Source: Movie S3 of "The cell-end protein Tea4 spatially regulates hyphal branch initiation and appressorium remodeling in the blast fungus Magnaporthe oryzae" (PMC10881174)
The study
The authors use live fluorescence imaging and gene deletion to examine what cell-end marker proteins and septins do in infection cells (appressoria) and in vegetative hyphae, the tubular cells of the fungus. Septa are the cross walls that divide hyphae.

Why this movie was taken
It is part of the description of hyphae, filmed during septation and branching. The strain expresses Tea1-GFP (green; a cell-end polarity marker) and Sep5-RFP (magenta; a septin), and cell walls are stained with calcofluor white (blue, labelled CW). No gene deletion is stated for this movie. It is a single three-colour panel, a rotated three-dimensional view made from a Z-series; the white box is the edge of the imaged volume. There are 20 frames, about 3 min apart judging by the printed clock, covering about 57 min. Scale bar 2 µm.

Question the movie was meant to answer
Where are Tea1 and Sep5 relative to the cell wall during septation and branching, and how does each change over time?

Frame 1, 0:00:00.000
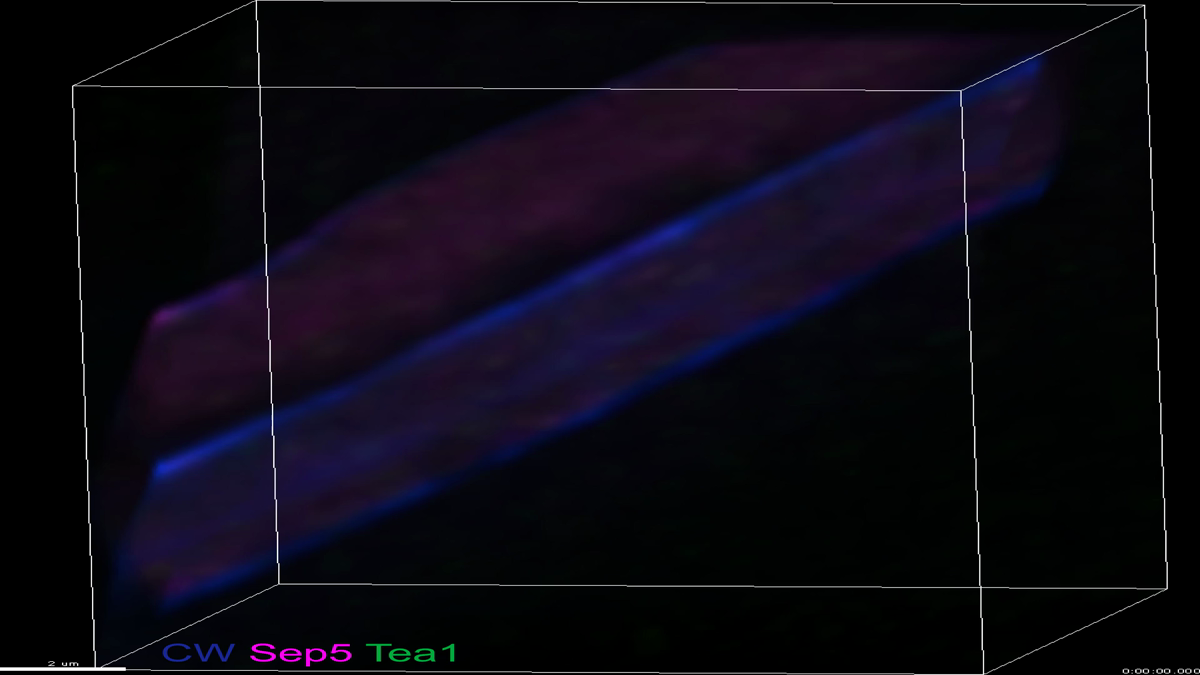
Two hyphae of the blast fungus lie side by side, each a walled tube that normally extends at its tip, divides itself with cross walls and starts new tips as side branches. Calcofluor marks chitin-rich wall. Sep5 is a septin, a family whose members assemble into filaments, rings and collars on the inner face of the plasma membrane, where they typically scaffold other proteins and limit their spread. Tea1 is known from fission yeast as a marker that microtubules carry to cell ends to direct growth. A septum and a branch both require the fungus to choose a spot on an existing cylinder and build wall there, so the movie asks when and where each protein gathers relative to that new wall.

For now both hyphae appear to be between such events. Calcofluor outlines the side walls of the nearer hypha, more weakly those of its neighbour, and no cross wall or bulge interrupts either tube. Sep5 is faint and spread through both cells, with only slight patches near the wall and no ring, so most of it is probably an unassembled cytoplasmic pool. Tea1 barely rises above background and marks no site, as might be expected if no tip lies within this volume.

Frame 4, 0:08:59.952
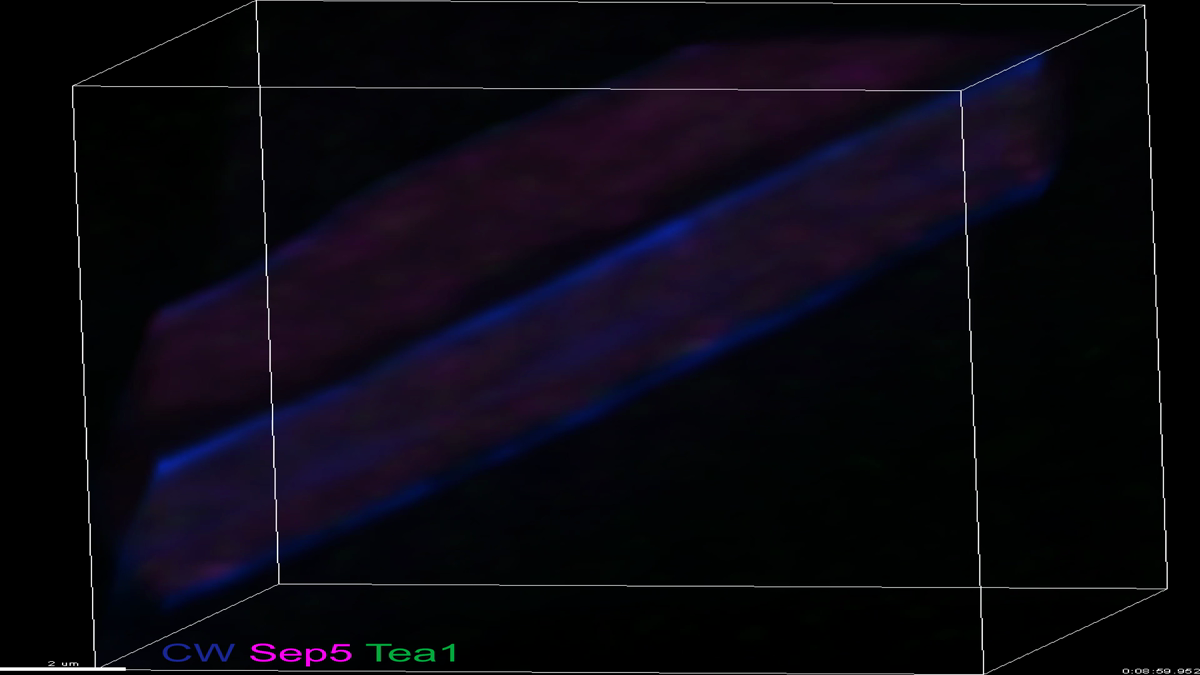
Over these nine minutes neither hypha commits to a septum or a branch. The side walls keep their outline, with no cross wall, ingrowth or bulge, so neither cell has visibly begun building new wall in this stretch. Sep5 remains mostly diffuse. Its faint patches do not persist: the one at the cut-off end of the farther hypha fades, and others show briefly inside or along the nearer hypha, including one now against its outer side wall. None lasts between time points or spreads around the circumference as a ring would, so they are probably small, short-lived septin clusters, or just noise in a weak signal, and not yet a marked division site. Tea1 still gathers nowhere.

This gives a baseline: a mature side wall alone holds no lasting Sep5 or Tea1 accumulation here, so a stable band or spot appearing later would be newly recruited.

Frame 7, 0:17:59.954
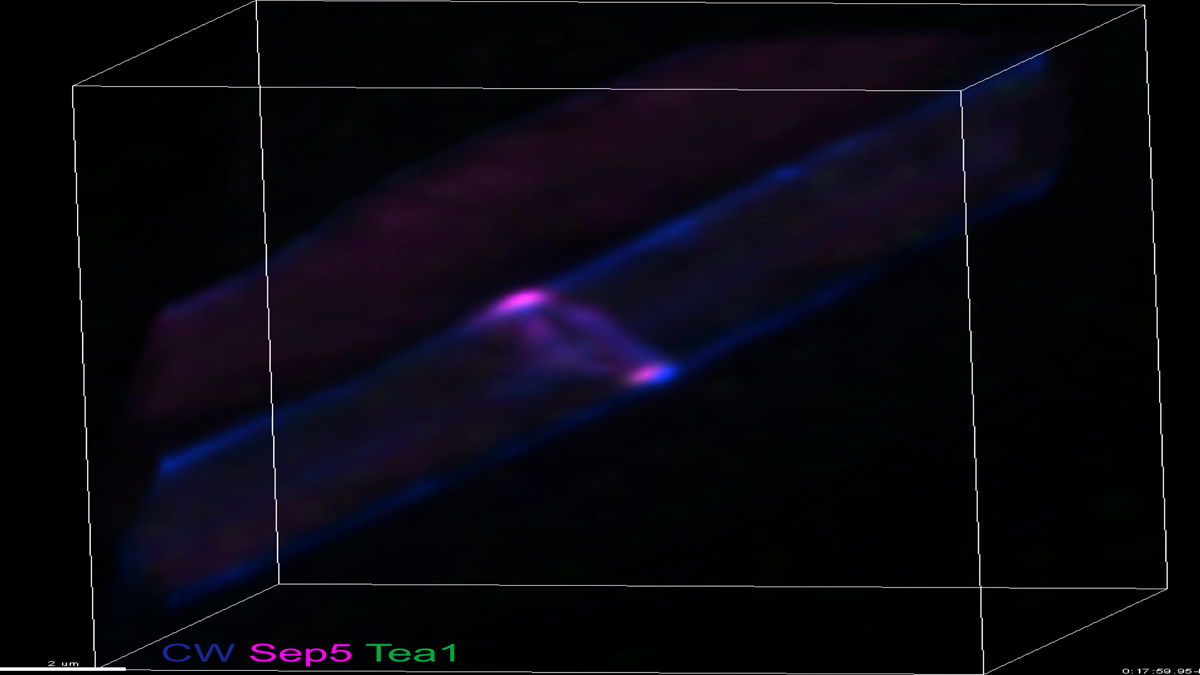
The nearer hypha has chosen a division site and begun building a septum there. Sep5 gathered first: by about 12 min it formed loose patches at the membrane on opposite sides of the tube, and by 15 min these had become a bright, tighter hoop about 1 µm further along, while marks on the side wall stayed put. The septins therefore probably slid along the membrane or reassembled as they condensed; in Neurospora, a loose actomyosin tangle likewise condenses and shifts along the hypha before it becomes the contractile ring (PMC4011870). The hoop then held its place, and by 18 min calcofluor appeared along it, strongest beside Sep5 at the outer side wall. Sep5 thus precedes detectable wall, consistent with septins helping organise wall synthesis, although the order alone does not show this.

Between 9 and 18 min diffuse Sep5 falls by roughly a quarter to a half on the two sides of the site but hardly changes in the neighbour, which forms no ring. This favours the cytoplasmic pool joining the hoop over bleaching alone. Tea1 remains absent from the site, so it does not visibly mark early septation here.

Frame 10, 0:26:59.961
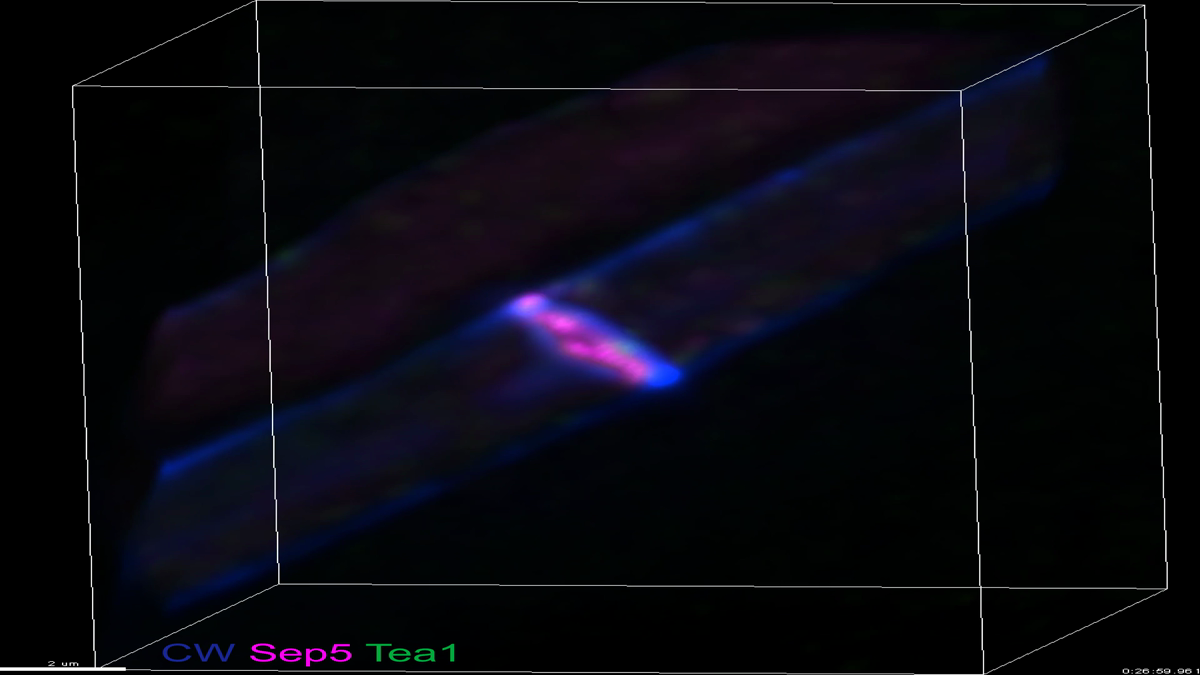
The nearer hypha is now closing the septum inward from its side wall, with Sep5 moving at the inner edge of the new wall. The hoop gained Sep5 but barely narrowed until 21 min. By 24 min its opening had shrunk, and by 27 min Sep5 forms a patchy, nearly closed plate across the tube. Calcofluor brightens as a rim outside it, most strongly at the outer side wall, where Sep5 has withdrawn; some Sep5 still overlaps wall at the opposite side.

Septins therefore probably follow the advancing membrane rather than stay where wall is finished. In Neurospora a contractile actomyosin ring stays at the septum's advancing edge and a chitin synthase joins it just before constriction (PMC4011870), but no such component is labelled here. Ascomycete septa usually keep a central pore, which cannot be resolved here.

Tea1 first becomes distinct at the septum at 27 min, as a spot at the edge of the Sep5 plate several times brighter than the scattered background specks. Recruitment thus begins while Sep5 is still dense, so the two proteins overlap on the septum. The faint Tea1 beside the septum is less certain. The neighbouring hypha starts no septum.

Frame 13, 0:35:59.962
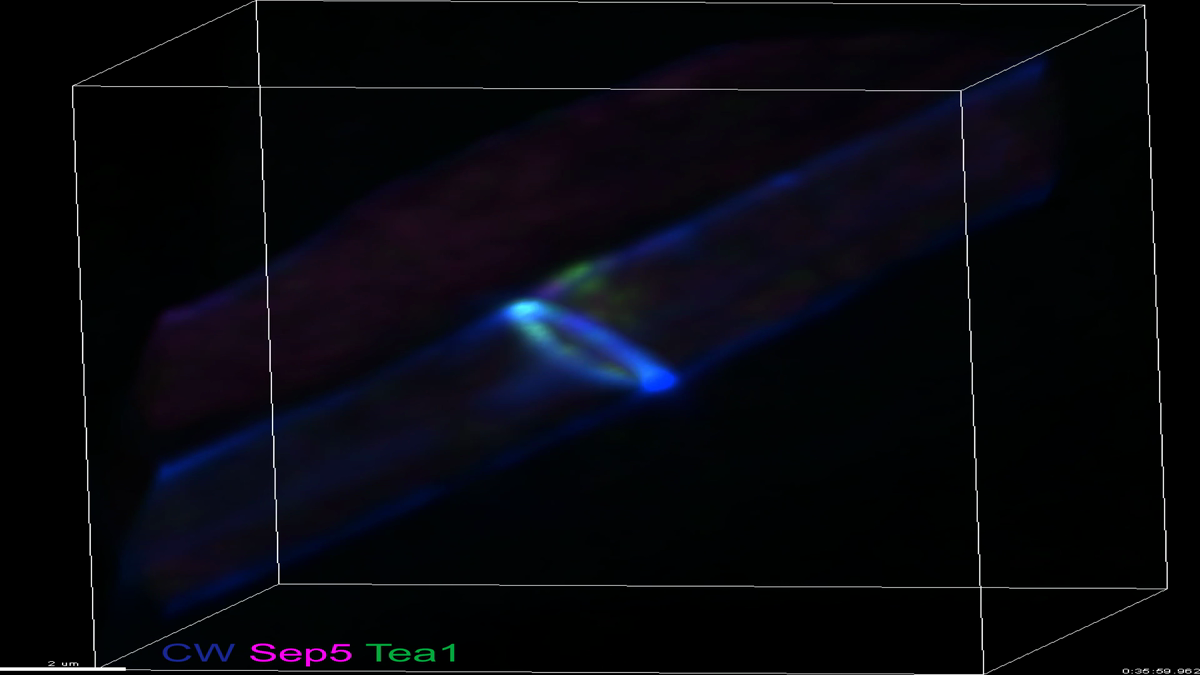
The septum is exchanging Sep5 for Tea1. Sep5 dims across the plate by 30 min, is down to roughly a quarter of its peak at the centre by 33 min and is gone by 36 min, while the neighbour's diffuse Sep5 holds steady, so disassembly is more likely than bleaching. As Sep5 falls, Tea1 builds up: it strengthens at the neighbour-facing edge by 30 min, forms several spots around the rim at 33 min and spreads along it by 36 min, still strongest at the side wall facing the neighbour. Calcofluor is brightest at the opposite edge, where Tea1 is weak, so this is not simply stain bleed-through. Tea1 thus overlaps the last stage of Sep5 and then outlasts it, perhaps marking the septum as a new cell end.

With Sep5 gone, the plate's centre is dark in calcofluor; wall there may be thin, poorly stained or still open, so closure is less certain than I suggested.

Tea1 also gathers in the compartment on one side of the septum, first as diffuse patches from 30 min, then as a patch at the neighbour-facing side wall with faint Sep5 beside it, while the compartment on the other side gains none. This could be a branch site, but no clear bulge exists yet.

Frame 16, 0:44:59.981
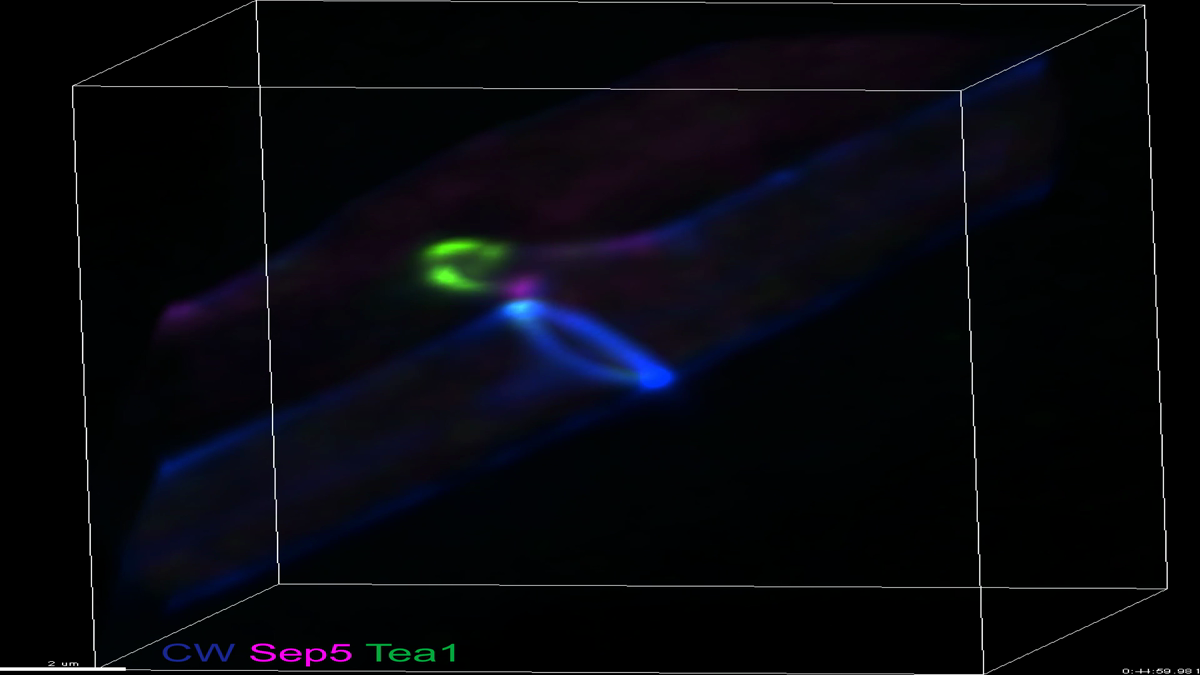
The compartment beside the septum has started a branch, confirming the Tea1 patch as a branch site. At 39 min Tea1 forms a crescent under a slight bulge in the side wall. By 42 min the bulge is a distinct outgrowth, and by 45 min it has lengthened by roughly another micrometre, bending back past the septum alongside the parent hypha. Tea1 brightens and stays with the advancing dome, as expected of a polarity marker at a growing tip. Its two bright lobes could be a cap or a collar just behind the apex.

Sep5 instead stays behind at the branch base, in a spot next to the septum and a band along the opposite flank. This is probably a septin collar seen from the side, perhaps helping confine tip proteins; Aspergillus septins also form rings at emerging branches (PMC3653863).

Septal Tea1 peaks at 39 min and falls to about a third by 45 min. Such loss is not the rule: in another movie with these two markers, Tea1 stays on a septum with no visible branch for about two hours. Here it fades just as the branch takes off, so the branch may draw on the same Tea1 pool, though transfer is not shown. Calcofluor barely stains the new dome, probably because its young wall is thin or low in accessible chitin.

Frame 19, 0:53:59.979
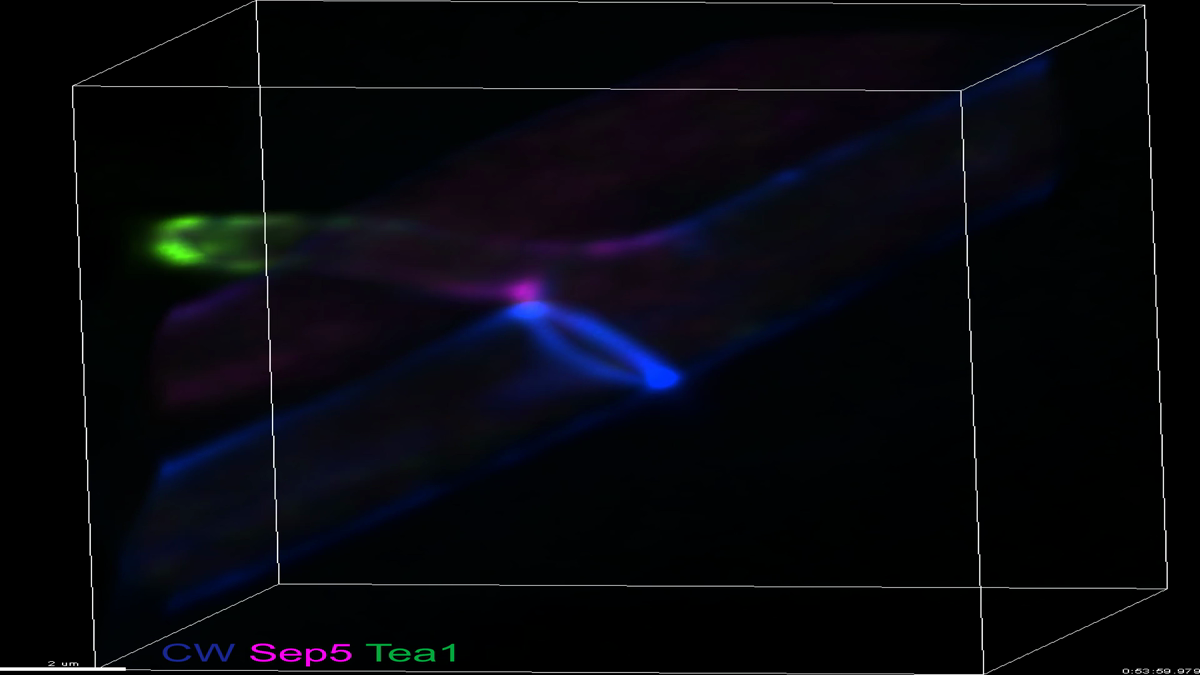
The branch has become a rapidly extending hypha, with Tea1 moving at its tip and Sep5 held at its base. The tip advances about 4 µm in projection over nine minutes, with slightly longer steps toward the end. It diverges from the parent and crosses the neighbour's outline without deflecting, probably passing over or under it.

Tea1 stays brightest around the apical dome, in two lobes that join at the front, favouring a cortical cap over a collar. Weaker Tea1 now trails along the flanks, perhaps left behind or released slowly as membrane leaves the growth zone.

Sep5 brightens at the septal corner and the opposite flank, with a faint extension up the branch but no tip accumulation. The fixed base position supports a collar, though a function as a barrier is untested. Remaining septal Tea1 fades to background, while the calcofluor-stained rim is unchanged and its centre still dark. The branch's side walls barely stain, so its young wall still probably has little accessible chitin.

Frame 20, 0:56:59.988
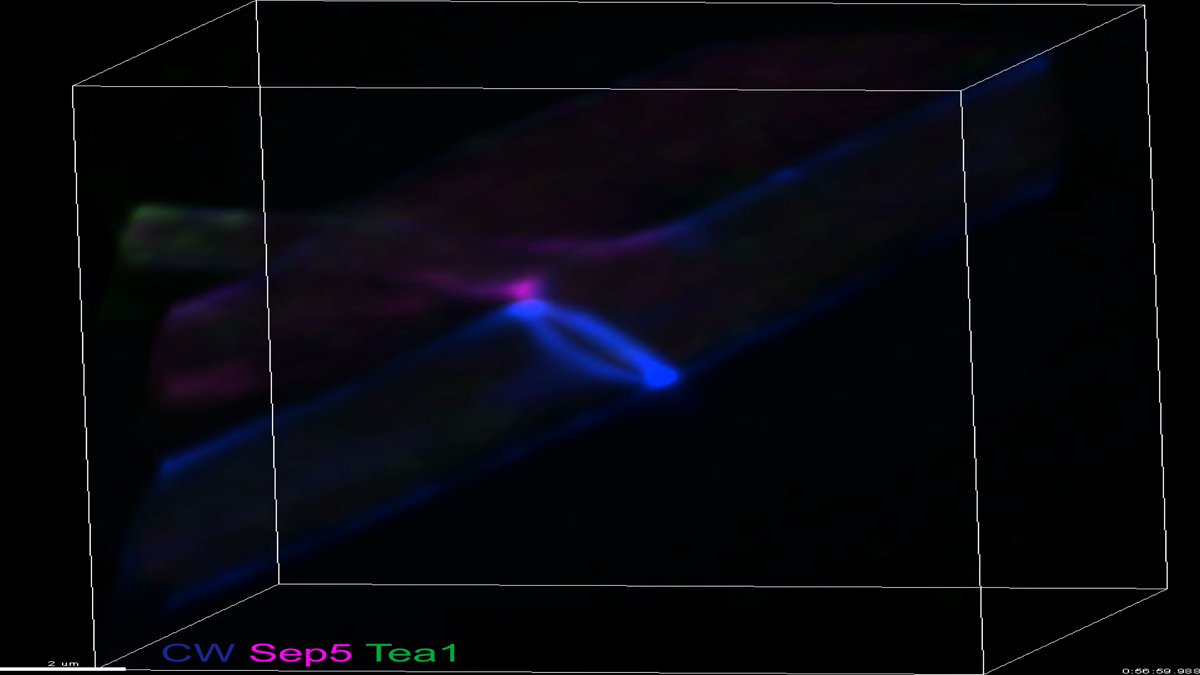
The branch tip has probably grown out of the imaged volume. The branch now ends in a flat cut face like those of the older hyphae, so the abrupt loss of bright Tea1 does not show that the cap disassembled or growth stopped. The stretch that held the bright apical dome at 54 min is still in view as side wall, with only weak, patchy Tea1. Most Tea1 therefore left that cortex within three minutes, presumably staying with the advancing apex while a little lingered on the flanks.

Sep5 remains anchored at the branch base, as a bright spot by the septum and a band on the opposite flank. Both sides now extend as faint streaks a little further into the branch, possibly septin filaments or bars spreading from the collar. The septal wall is unchanged, with neither protein returning to it. Tea1 thus travels with the growing end, whereas Sep5 marks the junction it leaves behind.

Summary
One hypha of the blast fungus divides itself with a cross wall, then starts a branch beside it, using Sep5 and Tea1 at overlapping but different stages. Until about 9 min the side walls hold no lasting accumulation of either protein. Sep5 gathers as patches at 12 min and tightens into a hoop by 15 min, before calcofluor reveals septal wall at 18 min. From 21 to 27 min the Sep5 ring closes inward while stained wall thickens outside it. Tea1 is first distinct on the septum at 27 min and builds up to 39 min as Sep5 leaves, gone by 36 min; Tea1 also gathers at the adjacent side wall. A bulge forms over that second Tea1 patch at 39 min and becomes a branch. Tea1 travels with the growing tip while Sep5 stays at the base, probably as a collar. By 57 min the tip has probably left the imaged volume. The neighbouring hypha neither septates nor branches.

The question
During septation, Sep5 precedes detectable new wall, then lies largely inside the wall rim as it closes (15 to 27 min), and leaves. Tea1 arrives during the last stage of closure, overlaps Sep5 for about 6 min, becomes strongest on the rim nearest the future branch, peaks at 39 min and fades. During branching, Tea1 marks the side wall at 36 min, before a clear bulge, then caps the weakly stained tip (39 to 54 min), while Sep5 holds the branch base to 57 min. The movie answers location and order clearly for this one septum and branch. It answers only partly on fine structure: the collar, final septal closure and tip behaviour after 54 min are unresolved, and function is untested.

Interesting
The branch arises right beside the new septum, about 20 min after septal wall appears, and bends back past it. The septum might supply a polarity cue, perhaps through Tea1. In another movie with these markers, a septum with no visible branch keeps Tea1 for about two hours, whereas here septal Tea1 fades as the branch grows, so the branch may draw on the same pool. The proximity is clear, but causation is a guess from one event. Map branch positions in many hyphae, compare Tea1 on septa with and without branches, ablate young septa, and repeat in a Tea1 deletion.

Sep5 leaves the septum shortly before it builds up at the branch base, so septins may be reused. My confidence is low, since the cytoplasmic pool could supply them. Photoconvert septal Sep5 and see whether it reaches the branch.

Calcofluor stains the septum strongly but the branch wall barely, even on flanks several minutes old. Young wall may have less accessible chitin, though poor dye access could also explain it. I am fairly sure of the difference, not its cause. Compare a labelled chitin-binding protein, fresh calcofluor and tagged chitin synthases.

